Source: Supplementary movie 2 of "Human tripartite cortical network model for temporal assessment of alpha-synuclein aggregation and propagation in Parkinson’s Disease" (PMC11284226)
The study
The authors grow cortical neurons from human induced pluripotent stem cells, add preformed alpha-synuclein fibrils (PFF) or vehicle (PBS), and follow structure and function at 3, 6 and 13 days after treatment.

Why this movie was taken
It illustrates the mitochondrial imaging and analysis in conventional cultures. Live neurons carry MitoTracker Red CMXRos (red), a dye that stains active mitochondria. The caption says that automatically detected mitochondrial spots and the total area covered by the MitoTracker signal are presented; these may appear as overlays. The time-lapse has 20 frames, 90 s apart, 30 min in total; the file holds more frames than this, so it may repeat or be edited. Two fields sit side by side; the left is blank in the first frame. No labels are visible in the frames seen, so which treatment, day or processing step each panel shows is unsure. No scale is given.

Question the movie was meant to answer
Do mitochondria change position over the recording, and how can their displacement and the stained area be measured?

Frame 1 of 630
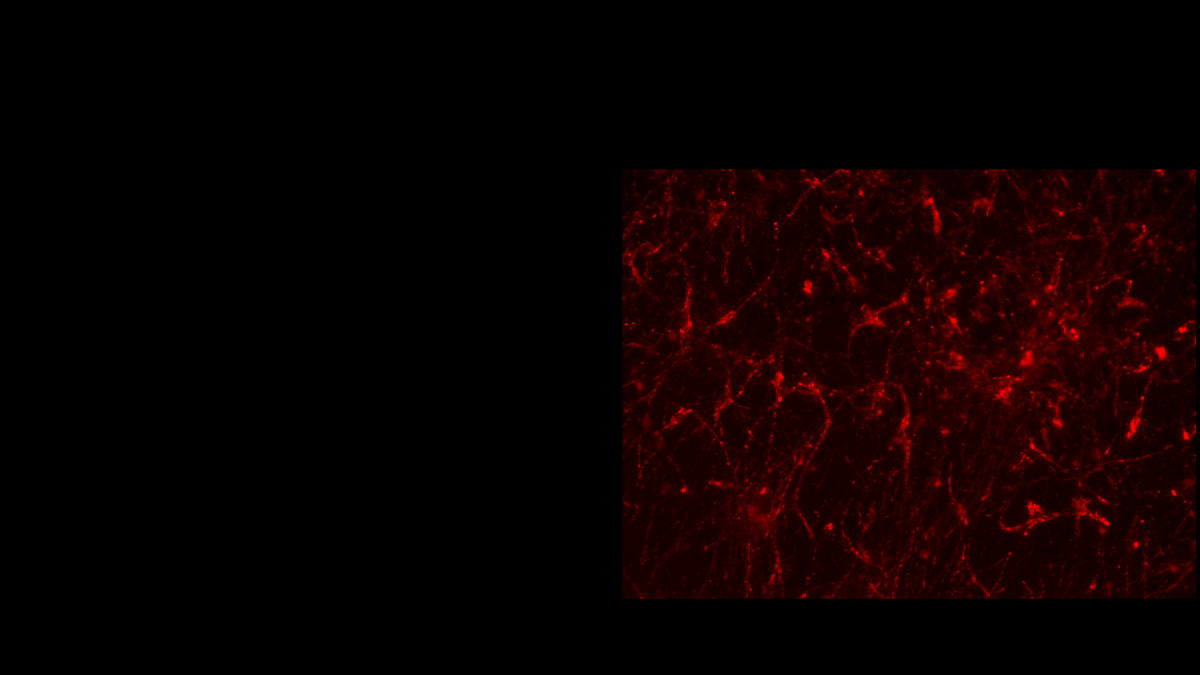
These human cortical neurons keep mitochondria throughout their cell bodies and long neurites, and they must distribute them because ATP and calcium buffering are needed locally, far from the nucleus. In neurons generally, kinesin carries mitochondria outward along axonal microtubules and dynein brings them back, while anchoring holds many in place at sites of high demand. MitoTracker Red CMXRos enters mitochondria driven by their membrane potential and then binds thiols, so its signal marks organelles that were polarised when loaded; because the dye is largely retained, later brightness is a poor gauge of potential.

At this moment the network holds abundant stained mitochondria. They line thin, crossing neurites as rows of separate puncta, and crowd into brighter patches that are probably somata, thick proximal processes or small cell clusters, where single organelles cannot be resolved. Diffuse glow around the densest groups probably comes from cells above or below focus.

The experiment asks how far these organelles move over 30 minutes, and how much area they cover. Alpha-synuclein fibrils could disturb transport or mitochondrial health, but this field's treatment is unidentified, and one still image cannot separate moving from anchored mitochondria. The companion field is still blank, so it offers no comparison.

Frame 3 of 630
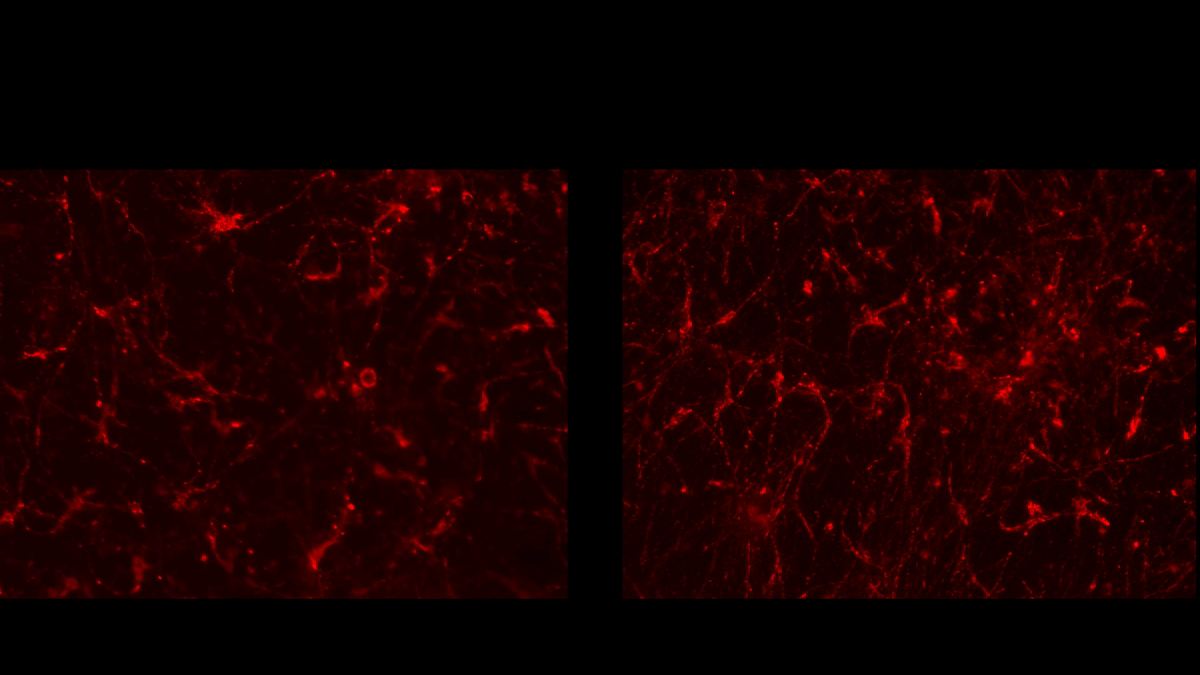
The second culture comes into view as an edit, not as cells taking up dye. Its neurons also hold mitochondria in both compartments: one cell packs them densely around its centre and sends them out along several radiating processes, while thin neurites elsewhere carry them as spaced puncta. Some cells show curved bands of signal, and one forms a closed ring around a dark core. The bands probably mark mitochondria pressed into the thin cytoplasm around a nucleus, which excludes the dye. The ring could be the same arrangement in a small rounded cell, perhaps a stressed one, or a swollen process.

This network has fewer punctate neurites than the first. Fibril-induced neurite or mitochondrial loss could do that, but so could lower cell density, uneven dye loading or a different focal plane, and treatments remain unlabelled.

In the first field, mitochondria keep their positions, so no transport is visible yet; these frames may even show the same time point.

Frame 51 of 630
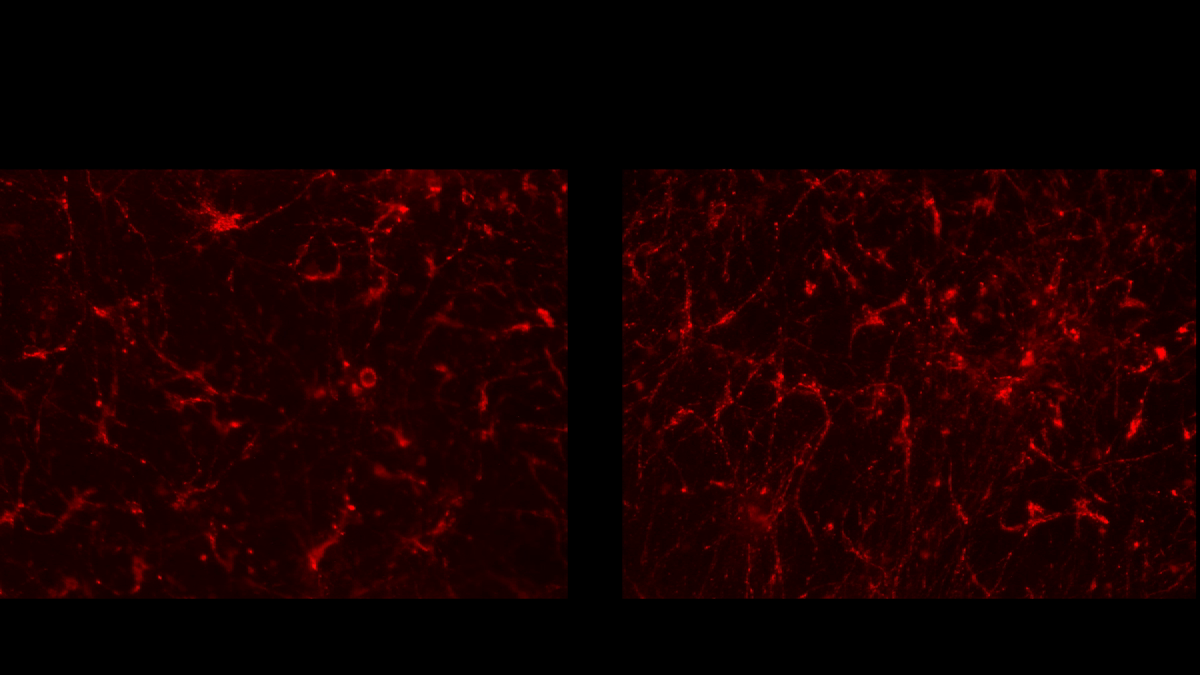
Most mitochondria hold position, but a minority are already being relocated. In the denser culture, a bright mitochondria-rich swelling at the end of a straight process begins to slide back along it, toward the thickly stained cell at the other end. On a fine neurite elsewhere in that network, a single punctum travels steadily toward the bright body where an arching neurite begins, covering about two-thirds of a cell-body width. In the sparser culture, a spindle-shaped, densely stained body slips along its own neurite, and a bead at the tip of a short process draws back. The cell bodies, the radiating cell and the closed ring keep their layout.

The stationary majority fits other neurons, where anchors such as syntaphilin hold most mitochondria. The movers are slow: five new exposures arrive here, about 90 s apart as stated. Motor-driven mitochondria in cultured mouse hippocampal neurons average about 0.6 µm per second (PMC2515853), so at that speed one would cross tens of micrometres between exposures and reappear as an unrelated spot. The displacements that can be followed are therefore the slow ones: creeping organelles, or neurites sliding with their contents. Fast runs would be missed.

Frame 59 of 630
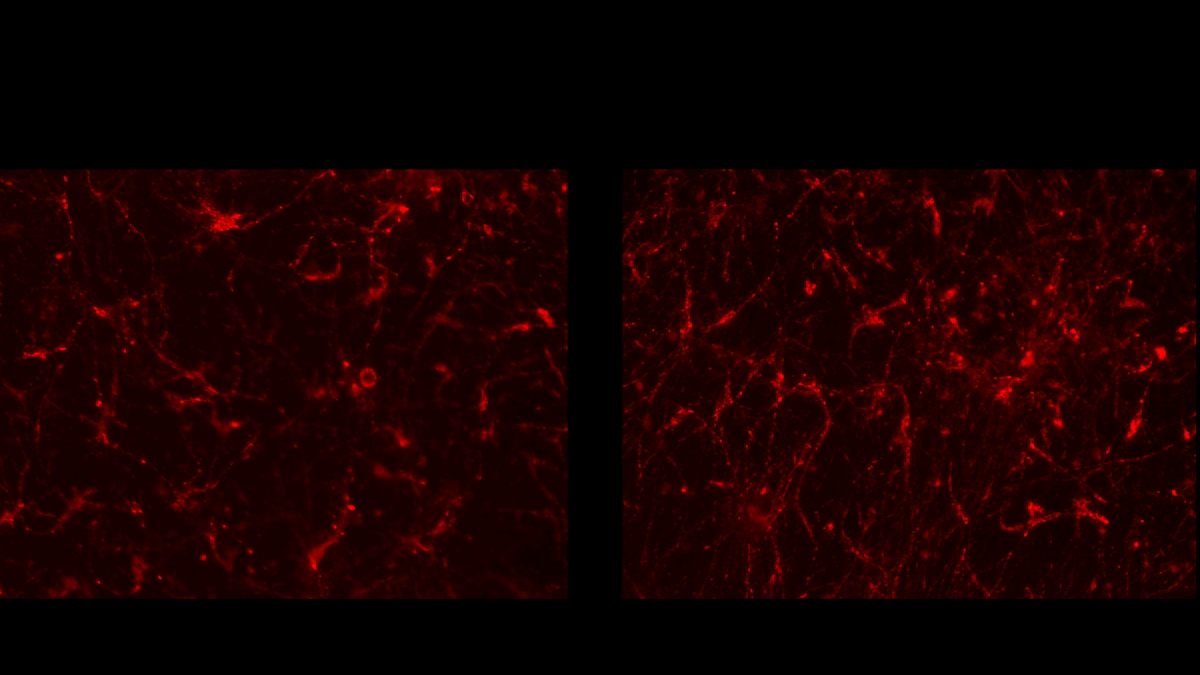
Neither network redistributes its mitochondria over this short stretch. In the sparser culture, the ring-shaped cell, the small bright bodies beside it and the beaded process leading to a thick, brightly stained cell all keep their shape and place. In the denser culture, the puncta along the curving neurites and the swelling on the straight process stay where they were. Slight brightness differences among faint mitochondria follow no neurite, so they do not indicate transport, fission or loss of stained organelles.

This stillness says nothing about docking, because no new exposure arrives here: the same moment is held on screen. The stability of the larger bodies in the previous interval is better evidence, since several exposures passed then while a few organelles moved among them. Nor does steady brightness show that membrane potential is being maintained, because this dye binds mitochondrial thiols and keeps its signal even after potential is lost (PMC11083894).

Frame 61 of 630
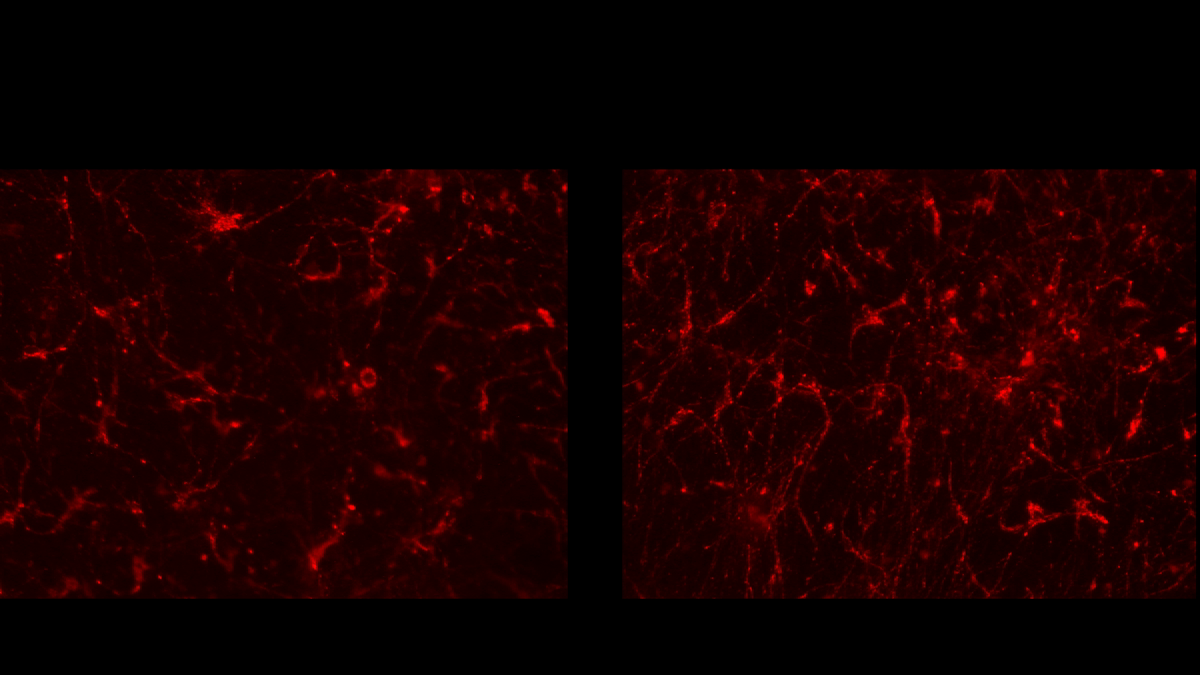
A single new exposure arrives, and nearly all mitochondria reappear where they were. In the denser culture, the branched cell keeps its organelles packed around its centre and along the same processes, the clustered bodies beside it are unchanged, and the arching neurites carry mitochondria along the same paths. The few organelles already under way take one more small step: the swelling on the straight process and the punctum on the fine neurite each shift by a small fraction of a cell body in their earlier directions. That continuity of direction separates them from flicker in faint puncta, which goes nowhere.

In the sparser culture, the ring-shaped and radiating cells are unchanged, while the spindle-shaped body continues to slip along its neurite. One step of roughly 90 s is enough to show that most resolvable mitochondrial mass stays in place, as expected if most organelles are docked. It does not distinguish fibril-treated from control neurons.

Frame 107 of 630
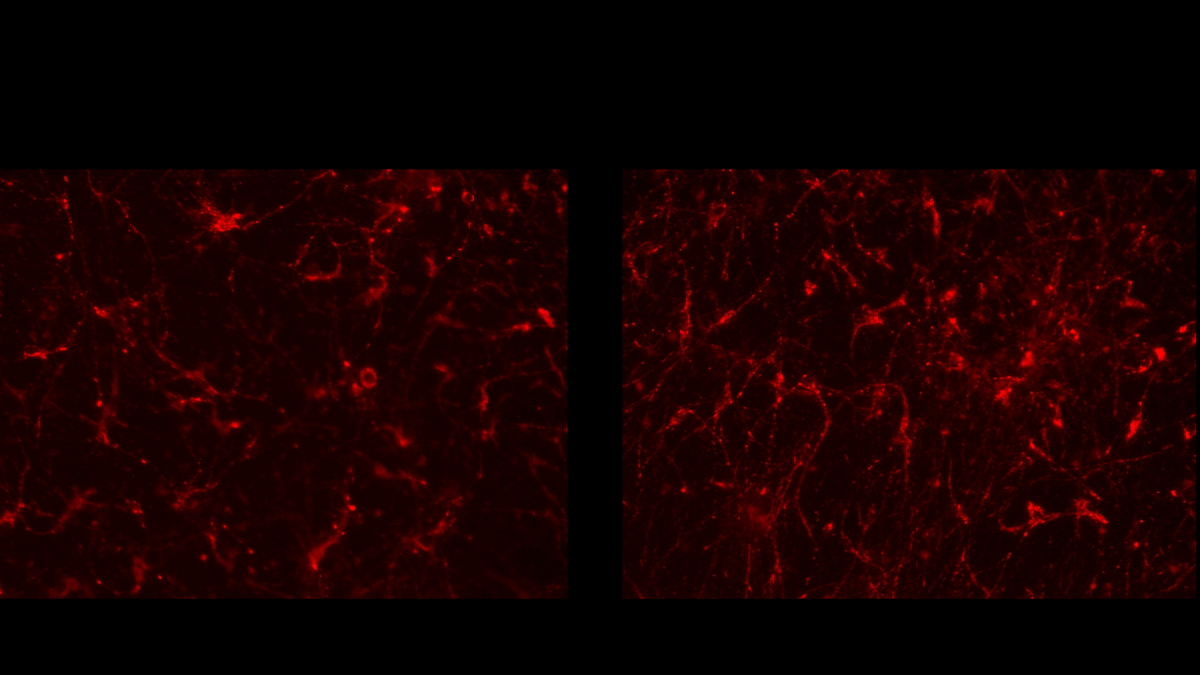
Both networks keep their overall mitochondrial layout while a minority of stained structures keep moving within it. In the denser culture, the swelling on the straight process slides further toward the thickly stained cell, by nearly half a cell-body width, and the stained end of the process draws back with it. A fine arc of neurite close to that end becomes faint over the same exposures. The punctum on the fine neurite goes on toward the bright body by a similar distance. In the sparser culture, the spindle-shaped body advances along its neurite, and the radiating cell keeps its processes.

The swelling could be a cluster of mitochondria carried by dynein, or the contents of a neurite tip that is retracting and pulling its organelles along. The withdrawal of the stained end favours at least some retraction, but without a membrane marker an empty neurite might remain beyond it. In either case displacement needs spot tracking, because these movers barely alter the total stained area. They occur in both cultures, so nothing here is specific to one of them.

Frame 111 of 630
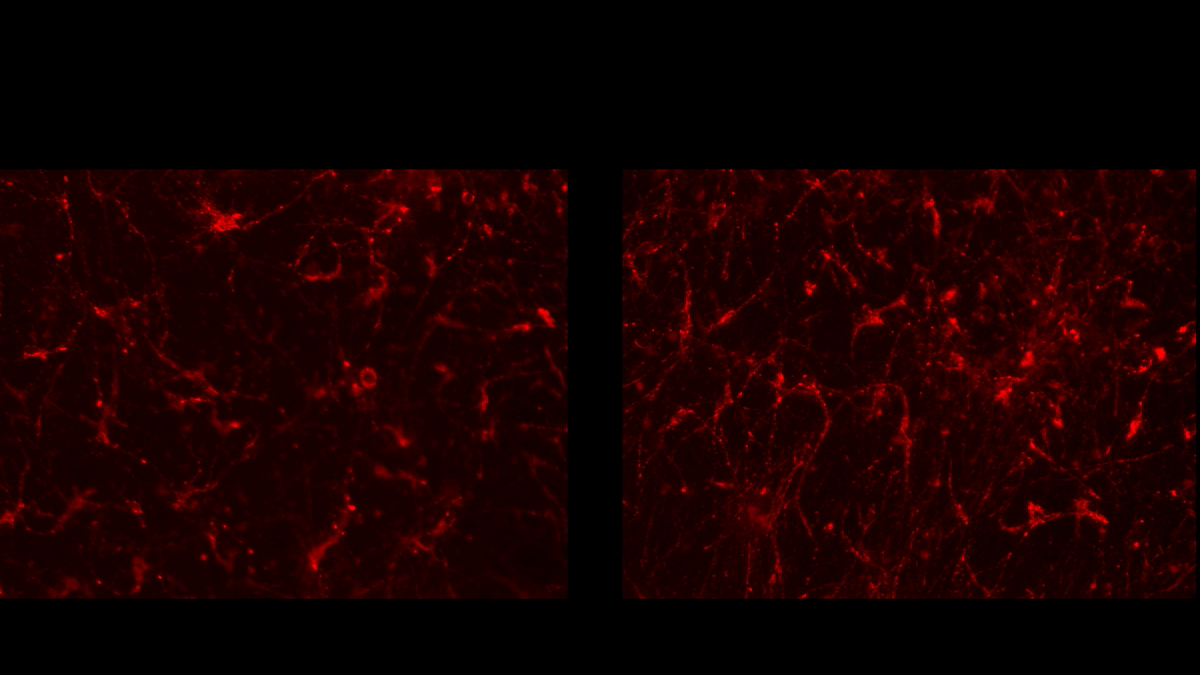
One further exposure arrives, and the mitochondria in both networks mostly stay where they were. In the sparser culture, the radiating neuron, the beaded neurites and the bodies beside the ring-shaped cell keep their shape and spacing. Slight softening of the ring's rim is not swelling, since its diameter and dark core persist. The known movers take only a small step: the swelling in the denser network shifts again toward its thickly stained cell, and the punctum on the fine neurite continues toward the bright body.

That ring is not unique: a smaller one lies near the end of a beaded neurite in the same culture. It could be a small soma with mitochondria around its nucleus, or a local swelling of the neurite with an unstained centre. Without a nuclear or membrane marker, neither can be called a sign of fibril damage. Small, repeated steps in one direction are what distinguish real displacement from focus or compression changes here, so this short interval means little without the sequence behind it.

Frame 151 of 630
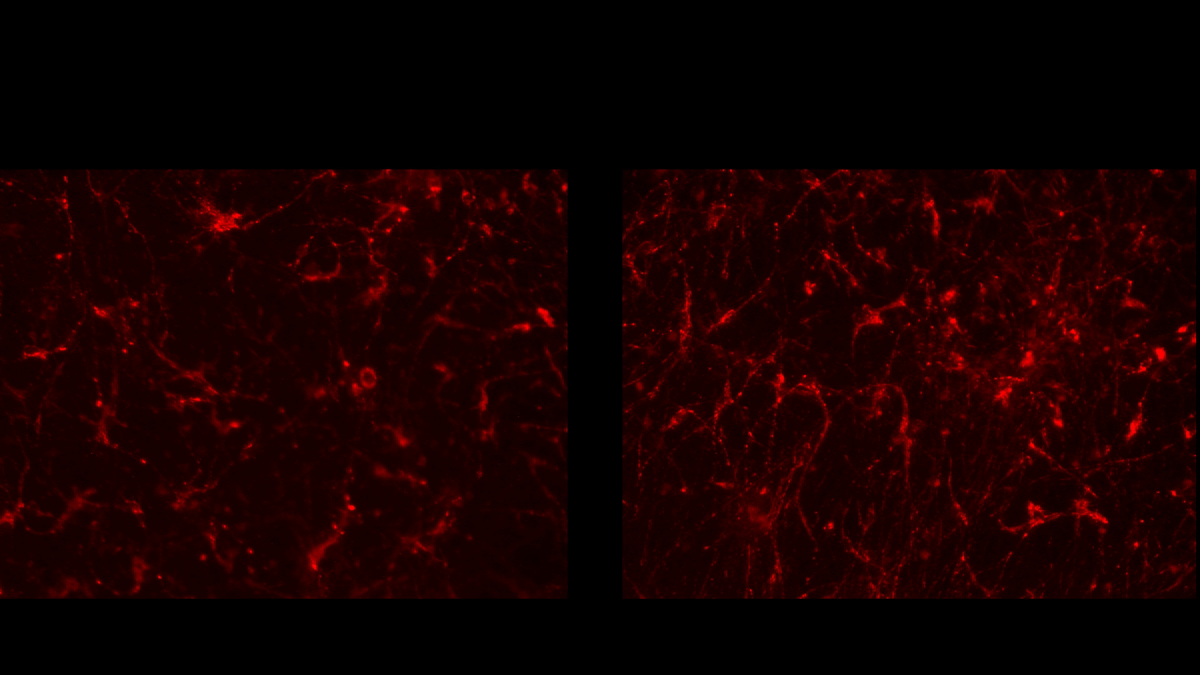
The mobile minority separates further from the docked majority. In the denser culture, the swelling slides on along the straight process by nearly half a cell-body width, and the punctum on the fine neurite reaches the bright body at the base of the arching neurite, where it can no longer be told from other signal. Other puncta in that network creep too: one at the edge of the glowing cluster moves toward it and then slows, and another approaches a small bright body. In the sparser culture, the spindle-shaped body is slowing. The stained somata and the radiating cell stay put, while the ring's rim dims slightly.

The cluster itself is a poor place to judge transport. Its cell bodies and crossing neurites overlap in depth, so mitochondria moving within them could exchange places, fuse or divide without altering the merged signal. Isolated neurites are more informative, and there most puncta keep their spacing while single ones pass along. The cells show no sign of acute damage from dye or illumination, although slower stress, including any effect of fibrils, would not necessarily show so soon.

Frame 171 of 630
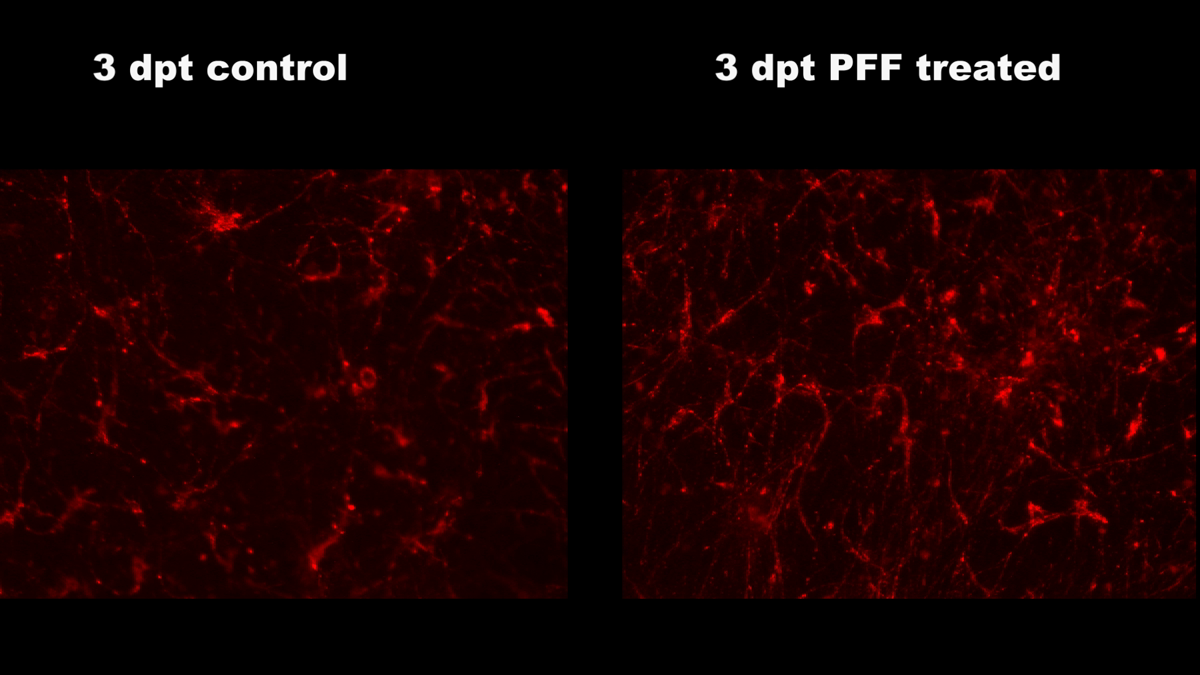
The newly shown labels identify the sparser culture as control and the denser one as fibril-treated, both 3 days after treatment. Fibril-induced loss, which I raised earlier for the sparser network, is therefore ruled out, and its ring-shaped cells cannot be a fibril effect either.

The PFF-treated neurons still carry mitochondria along many beaded and arching neurites, without obvious fragmentation of the network, and the sliding swelling on the straight process belongs to this culture. Day 3 is probably early: in mouse cortical neurons, lower respiration was measured 7 days after adding fibrils (PMC6419482). At one brightness threshold, stained signal covers about 12% of this field and 7% of the control. That could reflect more neurites, more mitochondria or greater dye uptake, but cell density, loading, focus and display scaling could differ too, and one field per condition cannot decide.

Over these two exposures the swelling and a few puncta in the PFF-treated network keep creeping, whereas the control's spindle-shaped body has nearly stopped. That body moved earlier, so the vehicle-treated cells also relocate mitochondria, and the interval shows no clear treatment difference in transport.

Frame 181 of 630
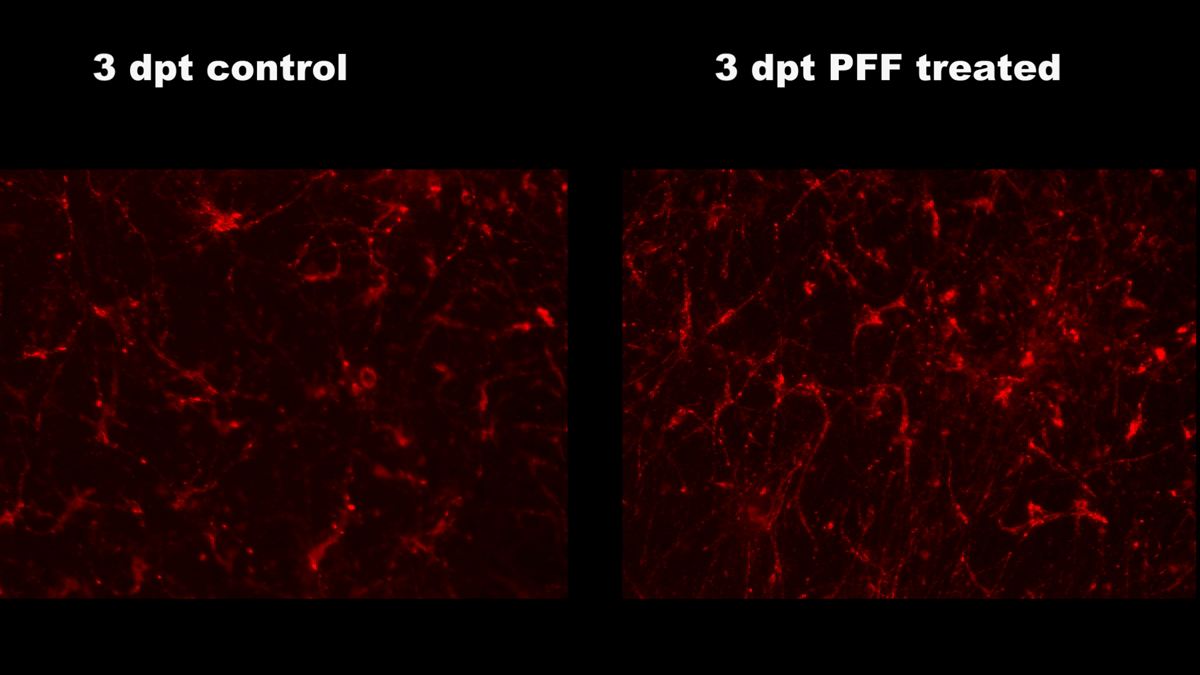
Most mitochondria in the control culture stay in place over this single new exposure. The puncta along its beaded neurites keep their order and spacing, and the radiating cell keeps its dense centre and long process. The ring is dimmer than when the control first came into view, but it keeps its diameter and dark core. The radiating cell has held its brightness much better, so uniform bleaching does not explain the ring; a focus change at its depth or a change in that cell could.

In the PFF-treated network, the swelling takes another small step along the straight process. Its continued creep argues against a complete block of displacement in fibril-exposed neurons, although it may be a neurite dragging its contents and not motor transport. If fibrils affect motility at day 3, the effect could be a shift in the mobile fraction or in run length, which needs many tracked spots to detect.

I earlier called the radiating cell a neuron, but MitoTracker does not identify cell type, and it could be an astrocyte if this culture contains glia.

